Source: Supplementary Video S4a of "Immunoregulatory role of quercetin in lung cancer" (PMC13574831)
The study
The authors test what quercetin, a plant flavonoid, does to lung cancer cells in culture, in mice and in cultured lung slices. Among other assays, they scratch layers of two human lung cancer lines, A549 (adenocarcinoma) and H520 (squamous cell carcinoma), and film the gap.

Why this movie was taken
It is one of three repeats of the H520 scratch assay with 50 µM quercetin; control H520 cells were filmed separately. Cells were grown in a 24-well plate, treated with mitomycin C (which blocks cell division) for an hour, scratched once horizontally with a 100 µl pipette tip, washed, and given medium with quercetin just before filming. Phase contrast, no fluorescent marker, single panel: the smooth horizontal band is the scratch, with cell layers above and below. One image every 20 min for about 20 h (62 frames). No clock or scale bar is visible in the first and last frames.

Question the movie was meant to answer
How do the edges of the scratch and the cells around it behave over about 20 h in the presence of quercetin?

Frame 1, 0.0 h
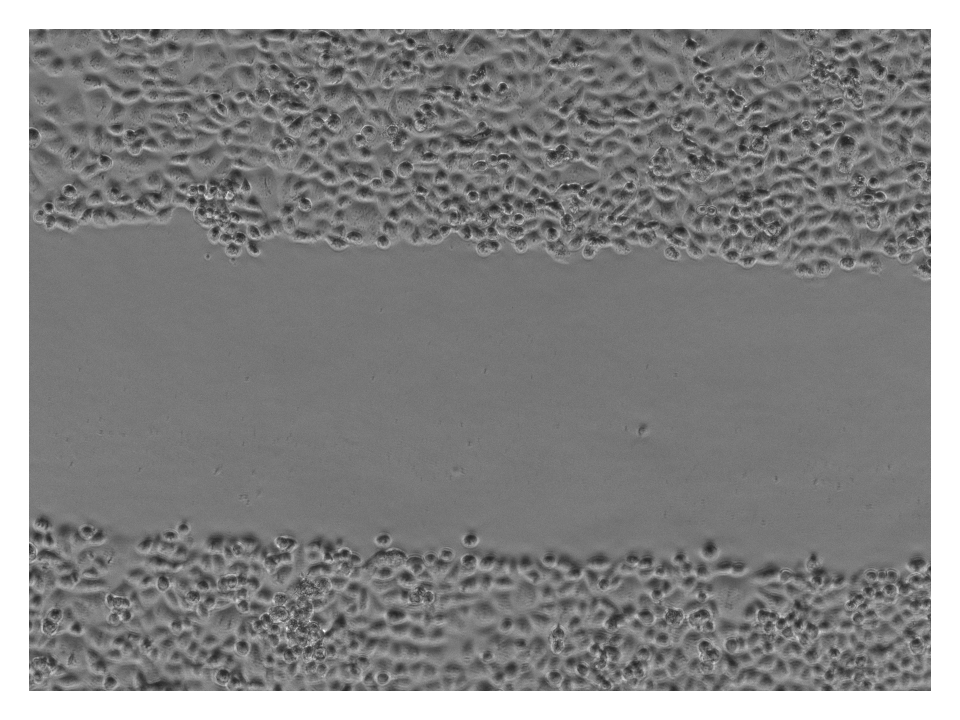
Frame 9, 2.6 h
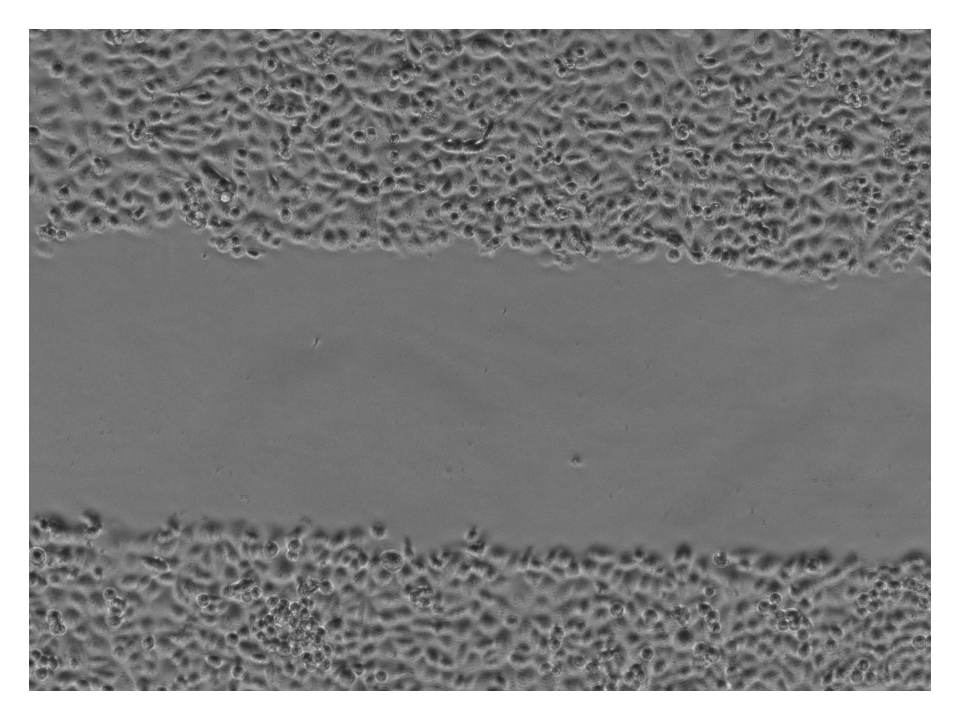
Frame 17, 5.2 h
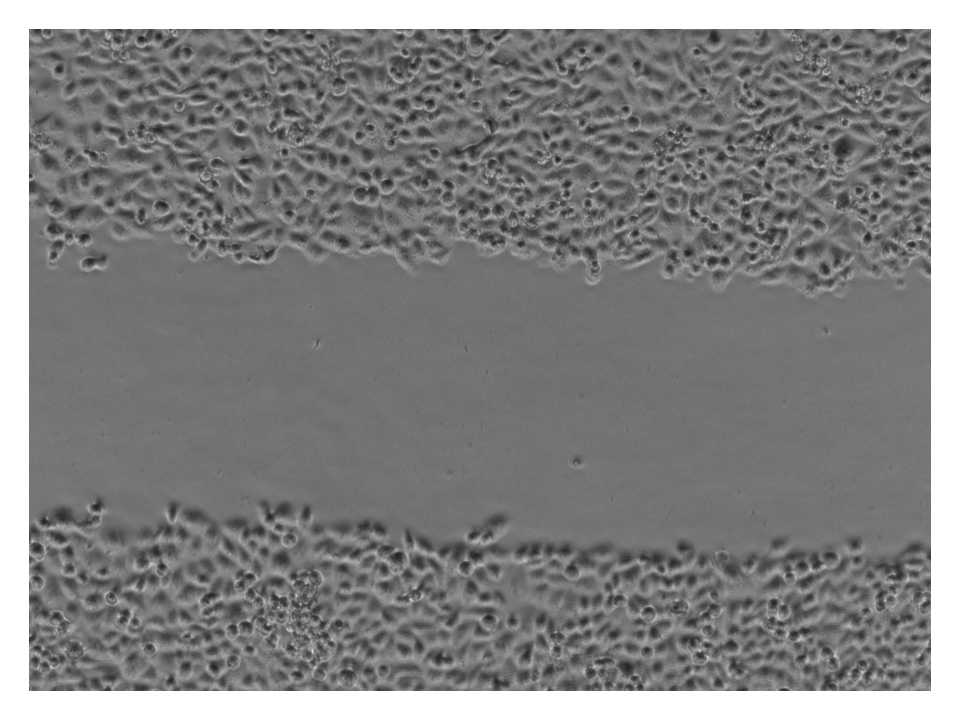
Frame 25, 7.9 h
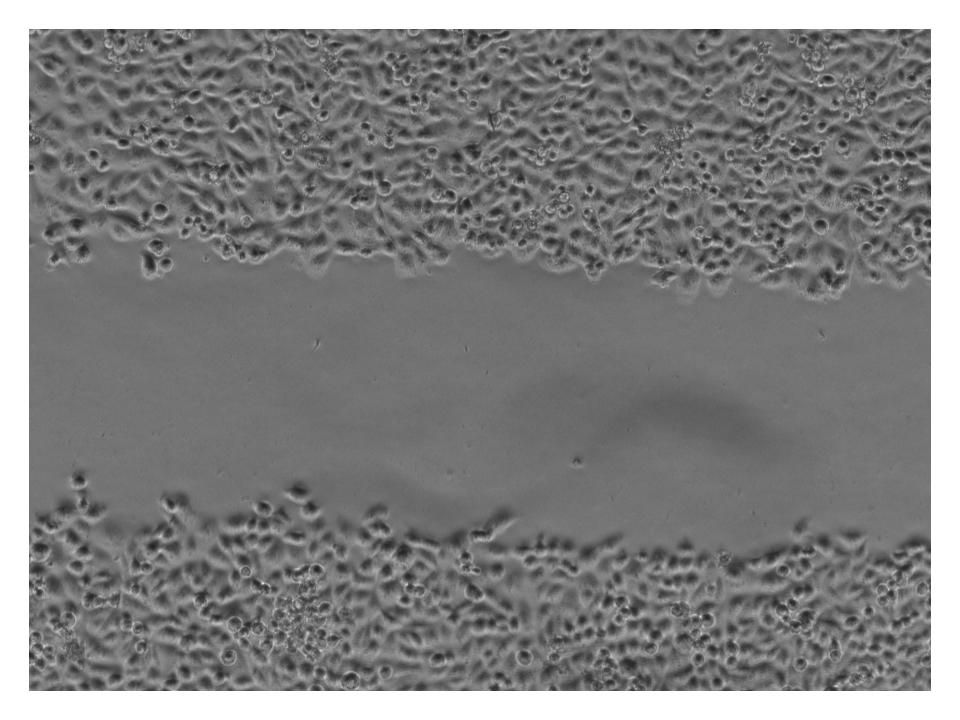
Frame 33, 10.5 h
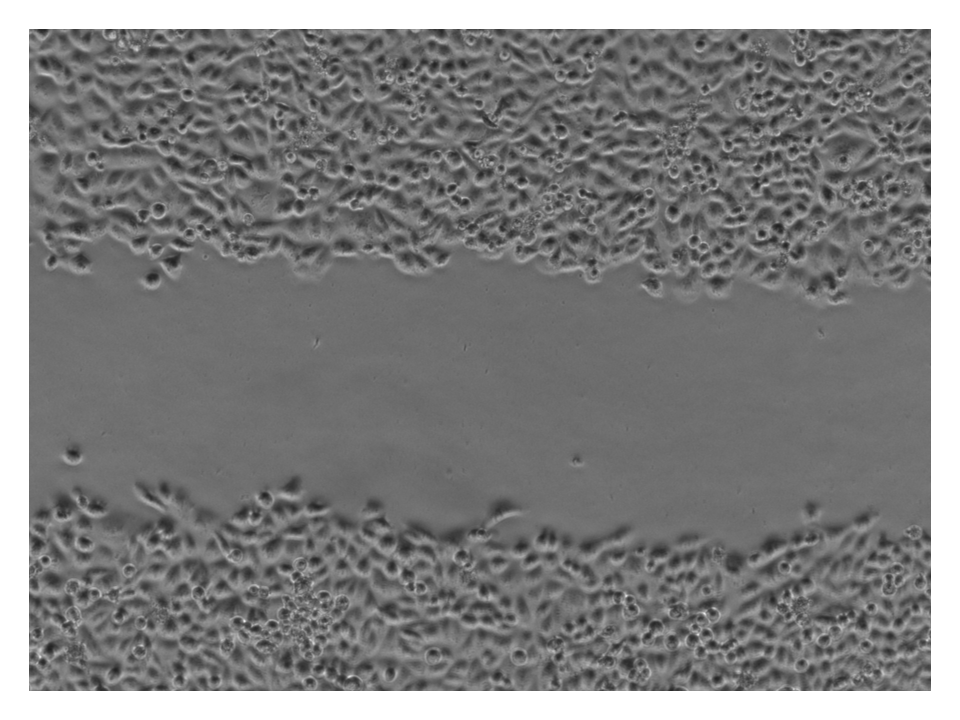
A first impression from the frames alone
The margin moves away from a nearly fixed interior cluster, so the front rows may stretch instead of the sheet translating. Seen: the large refractile cluster keeps almost the same position for 20 h, judged against a fixed mark on the plastic, while the margin in front of it moves into the gap. The tissue between them widens clearly, by well over half in a rough comparison of the close-ups. Inference: the advance here may come mostly from spreading, thinning or rearrangement of the first few rows, with little forward motion deeper in. This is a more local version of the cell-flattening idea in the summary and would fit weak transmission of pull rearward. The cluster may sit on top of the sheet and not report the motion of the cells under it.

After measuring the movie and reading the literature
Front rows stretch while deeper cells barely move
In quercetin-treated lung cancer cells beside a scratch, the edge moves forward while cells further back hardly move, so the tissue between them stretches; untreated sheets are graded too, and whether the drug makes the moving zone shallower is not settled.

The first reader saw the lower margin in S4a draw away from a cluster of round cells. This holds for the one cluster there. The plastic shifts only a few pixels. In 20 h the margin ahead of the cluster advances 64 px and tissue at the cluster's depth 10-17 px. Even that may be partly a shared upward motion of deep tissue in both sheets, of unknown cause.

The cluster does not mislead: monolayer on both sides, at the same depth, moves 7-10 px. Forward motion falls smoothly behind the margin, and the method recovered a synthetic shear of this form. The tissue between margin and a line moving with it deepens 1.58-fold at the cluster and 1.37-1.52-fold elsewhere on this margin.

Whether rows are stretched or added is not closed. Fine detectors count 8-17% more cell bodies near the cluster, far less than the depth gained. Coarse detectors count 50-62% more in the cluster columns, as much as the depth gained. I favour the fine ones, because frame 1 is crowded, and density falls at the front but not deep in S4a. Spreading is therefore an inference. Mitomycin argues against division but not against rearrangement.

All three quercetin wells and all three untreated wells are graded. Over whole movies velocity halves at 56-58 px in treated wells and 78-100 px in controls. Treated margins are slower, however, and the moving zone deepens as a margin advances: 48, 44 and 39 px in the first 20 px of advance, 85, 71 and 74 px beyond 40 px. Motion is thus passed rearward under quercetin, contrary to a simple reading of weak transmission. Up to 40 px of advance the groups overlap (55, 53, 45 against 77, 57, 43 px). Between 40 and 70 px they separate again in relative speed at 55 px (0.66, 0.64, 0.64 against 0.84, 0.90, 0.86), although almost not when scaled by margin speed (0.50, 0.52, 0.50 against 0.70, 0.54, 0.55). A drug effect beyond slower advance is possible but unproven with three wells each. No force was measured.

The paper reports gap area only; its main Fig. 5 could not be opened. The nearest opened paper, PMC5990758, describes falling velocity and rising density behind the front of mitomycin-treated MDCK sheets; PMC4109844 describes stretching that spreads back from a scratch. What is new is only the case: H520 cells, with and without quercetin.

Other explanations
1) Quercetin makes the moving zone shallower for a given advance. About 20%.
For: at equal time (first 11 h) speed at 40-60 px relative to front is 0.50/0.45/0.46 (quercetin) against 0.89/0.81/0.74 (control); late, at 40-70 px of advance, speed at 55 px relative to front is 0.66/0.64/0.64 against 0.84/0.90/0.86 and half-depth 85/71/74 against 89/99/92 px, 3 of 3 against 3 of 3 without overlap.
Against: up to 40 px of advance they overlap, half-depth 55/53/45 against 77/57/43 px; relative to margin speed, 0.35/0.36/0.24 against 0.46/0.22/0.15, and late 0.50/0.52/0.50 against 0.70/0.54/0.55, nearly touching. Single sides scatter widely (43-115 px quercetin, 58-153 px control, late). S4a had barely passed 40 px of advance. Control S3a has coarser texture (18.3 px against 13-15 px spacing). Control front speed by PIV is only about half the margin speed, so front-normalised profiles may be flattened.
2) Floating cluster not reporting the sheet: rejected in S4a, flanks move as little.
3) Stage drift: rejected. Darkening and rising contrast do limit counts.
4) Added rows, from rounded cells re-entering or from rearrangement: not excluded.

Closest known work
PMC5990758 (opened, passages): nearest. Mitomycin-treated MDCK sheets; says velocity decreases and density increases with distance from/to the moving front respectively. Same: graded velocity and density in a sheet with division blocked. Differs: MDCK on strips, millimetre range, no quercetin.
PMC4109844 (opened, passages): scratched DA3 tumour and MDCK cells; with HGF/SF, acceleration and stretching propagate backwards from the edge and cells enlarge. Same: front stretching and rearward recruitment. Differs: cell lines, Met activation.
PMC7235313, PMC13290391: search results only.
Two quercetin searches returned no velocity-field study. Left as new: only the numbers for H520, with and without quercetin.

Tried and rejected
Mark tracking with wrong coordinates, redone (two marks that jumped or began on debris discarded, one later covered by cells). A check ended in an error before its global shift estimate; a check returned nothing. PIV at 1 h lag underestimated fast control fronts, redone at 20 min. Cell count in a check (71 against 71) included the upper sheet: withdrawn, replaced by a check. My first matched-advance test used mean speed; repeated with measured advance, which showed overlap early but separation late, so my earlier conclusion that the difference vanishes at matched advance is withdrawn.

